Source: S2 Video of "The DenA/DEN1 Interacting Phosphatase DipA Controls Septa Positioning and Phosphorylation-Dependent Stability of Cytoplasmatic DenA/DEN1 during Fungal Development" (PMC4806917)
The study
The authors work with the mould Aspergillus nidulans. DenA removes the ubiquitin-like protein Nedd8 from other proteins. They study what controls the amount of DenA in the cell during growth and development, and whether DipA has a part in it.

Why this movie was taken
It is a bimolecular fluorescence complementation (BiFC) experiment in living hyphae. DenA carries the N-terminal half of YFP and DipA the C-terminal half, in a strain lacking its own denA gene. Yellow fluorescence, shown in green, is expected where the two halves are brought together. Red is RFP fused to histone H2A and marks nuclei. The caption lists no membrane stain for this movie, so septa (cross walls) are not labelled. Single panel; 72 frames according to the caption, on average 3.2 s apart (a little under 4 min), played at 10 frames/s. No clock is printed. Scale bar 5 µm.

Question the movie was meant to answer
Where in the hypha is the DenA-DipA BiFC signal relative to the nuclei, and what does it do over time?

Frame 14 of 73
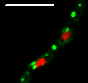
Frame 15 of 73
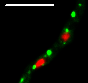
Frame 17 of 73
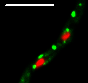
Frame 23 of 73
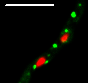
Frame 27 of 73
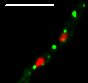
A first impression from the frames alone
Two DenA-DipA bodies bracket the whole lower nucleus, including its H2A-poor pocket, at a fairly constant spacing. Seen: the far-end body and a faint spot beyond the pocket recur on opposite sides of this nucleus. By eye they stay roughly 1.4-1.9 µm apart (compare frames 23, 33, 43, 60, 67, 73), while the chromatin between them shortens, broadens and tapers. From frame 60 on, both lie farther toward the upper nucleus than before, as the nucleus does. In frames 64-73 the chromatin reaches toward the faint spot, which hardly moves. Inference: both spots may sit on the unlabelled nuclear envelope. The late 'stretching' would then be chromatin rearranging, or the nucleus rotating, inside an envelope of nearly constant length. That weakens the notes' idea of an external pull. The notes treat the two spots separately.

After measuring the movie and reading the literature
Two protein spots shift together with one nucleus
In one nucleus of one fungal hypha, a bright and a faint DenA-DipA spot lie at opposite ends about 1.8 µm apart before and after the nucleus makes one half-micrometre shift, but over the whole movie their spacing is no steadier than chromatin length, so a nuclear envelope of fixed length is not shown.

Two tests came out against the finding. Over 47 measured frames, spot spacing is no steadier than chromatin length (CV 6.0% and 6.3%; ratio 0.95, interval 0.68-1.38). And the faint spot cannot be followed through frames 45-57, where the tracker accepts it in 4 of 13 frames and a seed-free search puts the strongest peak at the right distance in 1 of 13. The decisive tests, envelope, nucleolar and spindle-pole markers in 3D, cannot be run here.

What remains concerns one nucleus. A bright body sits at one chromatin tip in all 60 frames. A faint spot lies at the other end in 47 of 60. It is firm in 58-73: 16 of 16 frames without seeding, 1.84 ± 0.07 µm from the bright body. Earlier the seed-free search agrees in 9 of 14 frames (21-34) and 6 of 10 (35-44), with several competing peaks.

At about frames 57-60 the lower nucleus shifts once, by roughly half a micrometre, and both spots end up displaced alike. The upper nucleus moves much less and the lower outline stays within 2 px, so the whole field did not drift. But the outline beside the nucleus narrows by about 4-5 px per edge, so tilt, focus or local shape change is possible. The high overall correlation of the spots (0.91) is mainly this single step. A flank spot keeps its distance less well (CV 17.9%).

The H2A-poor pocket may be the nucleolus. Green is lower there than in cytoplasm beyond in 10/13, 7/10 and 5/5 frames in three windows, but only 5/11 at the end; a green rim shows in frame 48, and faint red is present.

Late, chromatin lengthens by 0.13 µm from 60-63 to 69-73 while spacing rises 0.05 µm. That fits chromatin extending inside a steady envelope; it equally fits rotation or tilt, and does not exclude a pull. Early, spacing varies more than chromatin (ratio 1.66), and saturation may bias that comparison.

The paper reports complexes near but not inside nuclei and shuttling. Fig 7, S6 and S7 show no such pair. S1 gave no reliable repeat (10/18 frames, mobile bodies included); S3 has no nuclear marker. DipA is reported on early endosomes, so these may be endosomes at nuclear ends; that is inference, and the main paper was unavailable.

Verdict: nucleus-associated bodies with one joint shift; constant envelope length unproven.

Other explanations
1. The faint spot is different bodies or rim lobes at different times (about 40%). For: 4/13 and 1/13 in 45-57; 3.3 candidate peaks per frame early. Against: similar distance before and after (1.76, 1.83 µm); 16/16 late.

2. Both spots fixed on an envelope of constant length while chromatin rearranges (about 15%). For: late ratio 0.66. Against: overall 0.95, early 1.66, positive correlation, late Pitman-Morgan p=0.13.

3. External pull on the nucleus (about 25%). Not excluded: the lower nucleus moves, tapers, and spacing rises slightly. No force or microtubule marker.

4. Rotation, tilt or focus change (about 35%, can coexist). For: outline beside the nucleus narrows by about 4-5 px per edge while ends are static; red dims. Against: both spots stay visible. Needs z.

5. Whole-field drift: rejected by the lower outline and upper nucleus. Duplicate frames: none.

6. Saturation and bleaching affect chromatin length (red 254-255 early); saturation may make early chromatin look steadier than it is. Contributes, size unknown.

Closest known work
PMC4806917 (opened), the nearest: same strain and movie, bodies close to nuclei. Left as new: two bodies at opposite ends of 1 nucleus, spacing numbers, and 1 joint shift.

PMC9882315 (opened): DipA and PxdA are on early endosomes; may identify the bodies; no nuclear poles in passages read.

PMC12991151 (opened): DipA as endosomal phosphatase linked to DenA; no such pair in passages read.

PMC5951981 (opened): GFP-MobA at the top of nuclei, the known spindle-pole position; similar place, different protein.

PMC4492595 (opened): nuclear envelope and nucleolus imaged at mitotic exit; no DenA-DipA in passages read.

PMC8101442 (cited; not available): PxdA-DipA paper, unread, may show DipA near nuclei.

PMC1993828 (abstract only): nuclear shape mechanics in fission yeast.

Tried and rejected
Overall r=0.91 as proof of coupling: rejected, mainly one step. My earlier pocket test compared a minimum with a median and so favoured a dark pocket; repeated with medians it is weaker, and fails in 63-73 (5/11). First tracker lost the spot at 58 and was re-seeded; the seed-free check supports late frames but not 45-57, and early ones only partly. Whole-field drift and duplicate frames rejected. S1 pair search unreliable. Checks gave no output and checks stopped early; the upper-nucleus, flank-spot, pocket, S1 and seed-free tests were rerun separately. Phase-correlation drift was never obtained.

